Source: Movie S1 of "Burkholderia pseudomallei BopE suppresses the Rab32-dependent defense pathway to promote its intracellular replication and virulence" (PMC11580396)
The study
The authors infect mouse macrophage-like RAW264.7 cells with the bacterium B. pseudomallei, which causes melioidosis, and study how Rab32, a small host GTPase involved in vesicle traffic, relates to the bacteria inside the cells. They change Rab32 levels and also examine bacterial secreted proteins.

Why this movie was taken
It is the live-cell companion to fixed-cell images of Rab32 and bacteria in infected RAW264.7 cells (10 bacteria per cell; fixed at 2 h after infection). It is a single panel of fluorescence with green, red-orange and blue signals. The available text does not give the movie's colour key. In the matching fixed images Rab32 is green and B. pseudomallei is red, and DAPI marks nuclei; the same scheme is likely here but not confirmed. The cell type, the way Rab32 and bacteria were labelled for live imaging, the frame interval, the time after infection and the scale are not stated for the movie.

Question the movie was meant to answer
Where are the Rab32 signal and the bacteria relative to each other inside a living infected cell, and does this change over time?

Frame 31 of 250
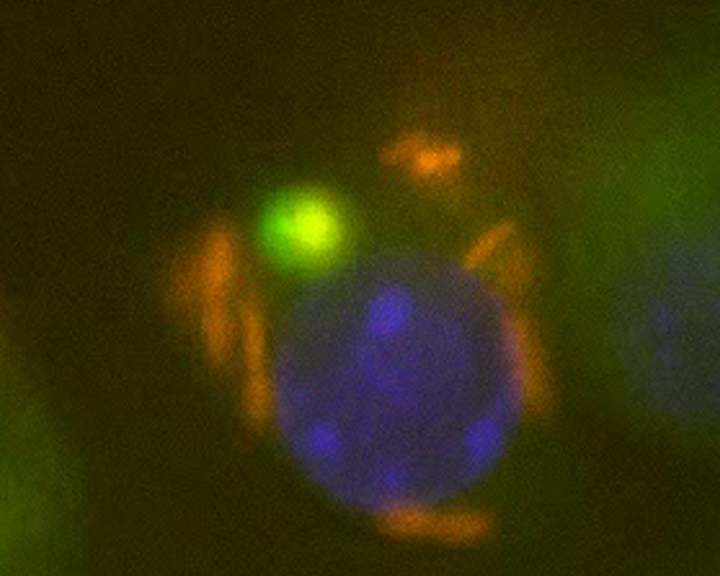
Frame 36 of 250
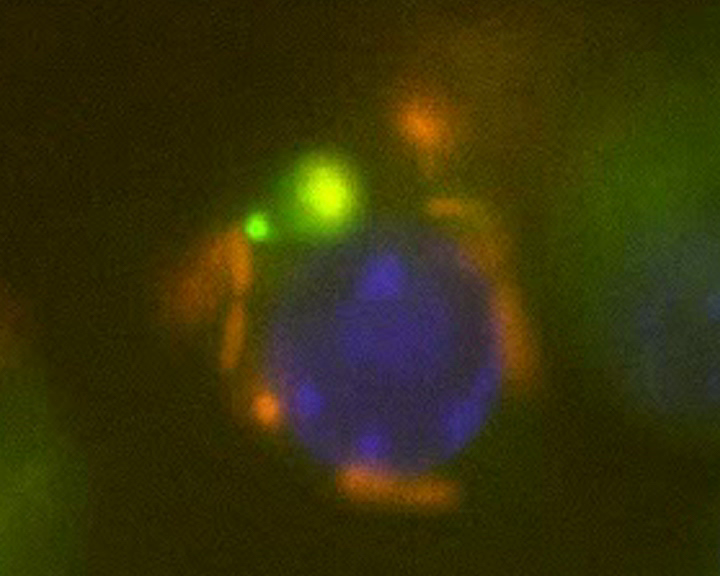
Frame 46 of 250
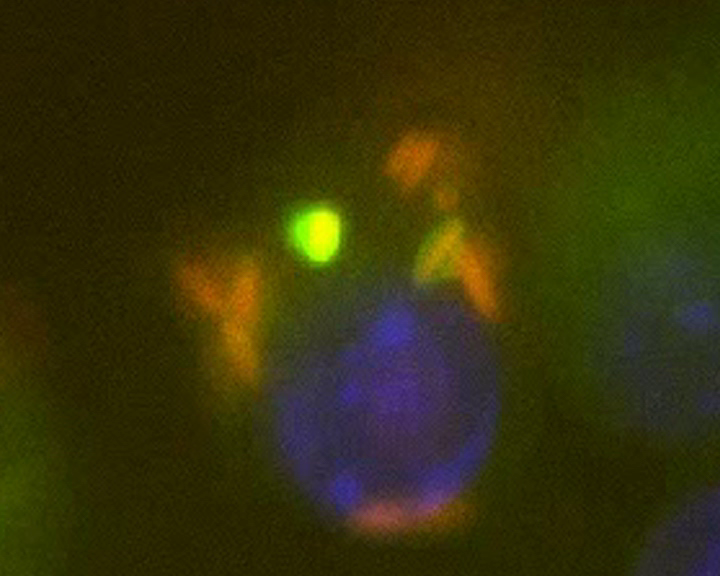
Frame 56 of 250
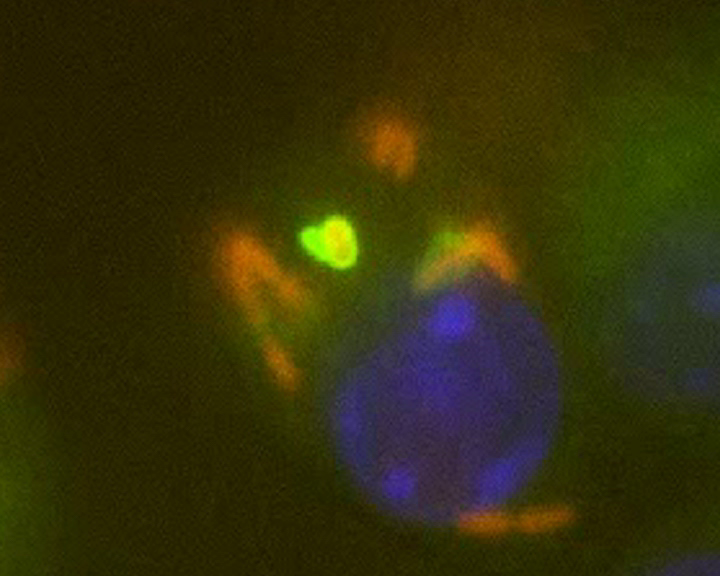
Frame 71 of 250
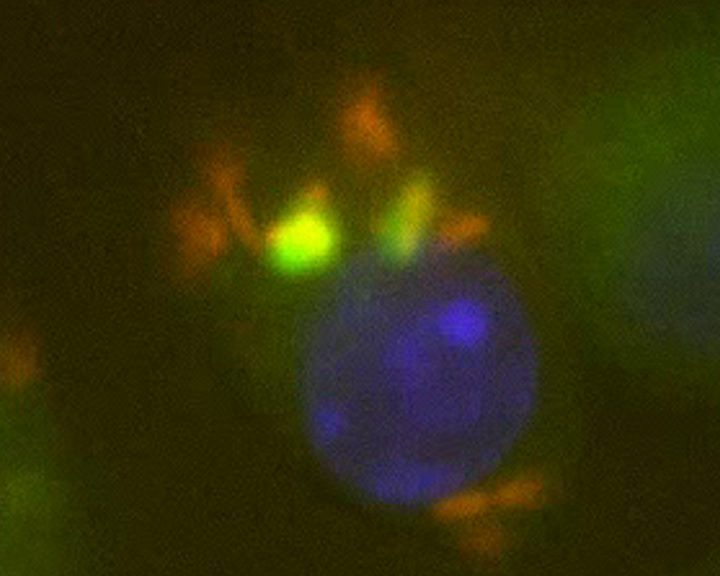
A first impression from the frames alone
One of two touching bacteria gains a Rab32 sleeve that stops at the boundary between them. Frames: the rod has almost no Rab32 at 31 and 36, a thin outline at 43-46, and a full-length sleeve by 71-96. A similarly bright bacterium touching its pole stays Rab32-poor. Knowledge: Rab32 coats some B. pseudomallei phagosomes, and some bacterial effectors inactivate Rab32 (Salmonella GtgE is a protease for it). Inference: both states coexist in one cytoplasm, so a cell-wide block on Rab32 cannot alone explain bare bacteria. The switch must be local to each bacterium: an intact versus ruptured vacuole, vacuole age, or local effector dose. Gradual late coating also suggests the rod sat in a Rab32-negative vacuole first, or was recaptured.

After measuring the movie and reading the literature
One bacterium gains a Rab32 coat, neighbour doesn't
In the one infected cell filmed, a rod-shaped bacterium with no detectable Rab32, a host defence protein, appears to become wrapped in it over twelve images while a bacterium beside it stays bare.

This rests on one pair in one cell, and the tests that would explain it cannot be run here: no depth, membrane, rupture or mutant data exist. Continuous identity of the rod is likely but not proven.

The movie shows EGFP-Rab32 in an infected RAW264.7 cell with red B. pseudomallei. Only 40 of 250 frames are distinct, so frames 31 to 96 give twelve time points of unknown spacing. Bacteria leak into green, so I used 144 bacterium-frames away from Rab32 as the null: green/red 0.44, 95th percentile 0.54. The rod starts inside that range (0.47), exceeds it at 11 of 12 points and reaches 1.42. Its neighbour stays at 0.40 to 0.48 for nine points, then reads 0.50 to 0.58. That late rise is spill: the mirror position across the rod holds more green at 12 of 12 points. Randomly shifting the measuring axes does not remove the effect, and unmixing shows green truly increasing while red also falls.

The rod is sharpest when barest, which argues against a coated vacuole drifting into focus. The green is first seen on the flanks, is one-sided at 56 to 61, stronger at one pole at 66 to 81, and even by 96. I infer, without direct evidence, that Rab32 membrane is added locally.

Evidence against my reading: between images the rod moves 11 to 55 pixels relative to the nucleus and its measured length varies from 37 to 91, so a swap between 31 and 41 is possible. The neighbour is blurred at 31 and 36. The rise pauses at 46-56 and dips at 81. Contact changes from V to side by side, apart, and end to end, so the claimed boundary is only an occasional view.

For biology, both states in this one cytoplasm mean a uniform block on Rab32 is not enough in this cell. Whether rupture, vacuole age, effector dose or chance decides is untested, as is recapture against ordinary late maturation. In this cell line roughly 39% of bacteria are cytosolic at 2 h, so mixtures are expected.

The authors already call the movie Rab32 vesicles capturing bacteria, some left free, and Fig 1D shows ringed and bare rods together. PMC6594657 already describes recruitment to B. pseudomallei phagosomes at fixed times. What remains new is a single-bacterium time course. A later rounding and loss of red in the same object is suggestive, but end-on view, exit, digestion and mistracking remain open.

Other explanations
1) Identity swap, a coated rod replacing a bare one, about 0.15. FOR: per-step moves of 11-55 px against lengths of 37-91 px. AGAINST: intermediate coats at 36, 41, 46 in the same place, and a recognisable V-shaped pair from 46 on. Weakest link: 31 to 41.
2) Pre-coated vacuole rising into focus, about 0.08. FOR: blurred wide-field look, no z. AGAINST: rod's red narrowest when green is least.
3) Rab32 vesicle above or beside the rod, not around it, about 0.05. FOR: one-sided green at 56-61. AGAINST: green follows the whole rod at 91-131 in several orientations.
4) Bleed-through, scaling or red loss alone, about 0.02. FOR: unmixed red does fall from 88 to 37-46 by 116. AGAINST: unmixed green rises from 3 to 116-120.
5) Neighbour coated at another depth: AGAINST, its excess is below the mirror control at 12 of 12 points; a thin coat below detection is not excluded.
6) Within real acquisition: ordinary late maturation of an intact phagosome versus recapture of a cytosolic bacterium. The movie cannot separate them.

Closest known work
NEAREST: PMC6594657 (opened, passages): Rab32 is recruited to B. pseudomallei phagosomes in RAW264.7 over 1-6 h, peak 60.4% at 2 h, scarcely on heat-killed bacteria. Same host, bacterium and marker. Differs: fixed time points at population level in the passages read.
PMC11580396 (source, opened): capture and mixed status stated; no kinetics or pairs.
PMC5927477 (review, opened): reports Rab32 on the surface of Listeria that escaped to the cytosol, read as re-sequestration (primary paper, Li et al. 2016, not opened); also GtgE and SopD2 acting on Rab32 for Salmonella.
PMC3055895 (opened, passages): 39/54/71% of wild-type B. pseudomallei cytosolic at 2/4/6 h in RAW264.7, 1 of 500 in a double membrane; mixed states expected, classical autophagic recapture unlikely.
PMC7998038, PMC7082077, PMC12133148: search abstracts only.
LEFT AS NEW: one measured time course of Rab32 gain on a single live bacterium beside a bare one.

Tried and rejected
Bleed-through and bleaching as sole cause. Axis placement as cause (jitter; axes were hand-placed, not blind). Neighbour coat (mirror control; the mirror position can include one-sided coat, notably at 61). Second coating event: the left-hand bacteria at 41-61 show only faint diffuse green, gone by 66; isolated ratios of 0.71 at frame 171 and 0.79 at 221 were not followed as events. So 1 clear event against a mean of 3.75 bare-class red components per image (components can be merged bacteria). Reading the red-looking main compartment as holding bacteria: rejected, since it saturates and green-only vesicles alone give R/G 0.38-0.40. Automatic segmentation often merged the pair.

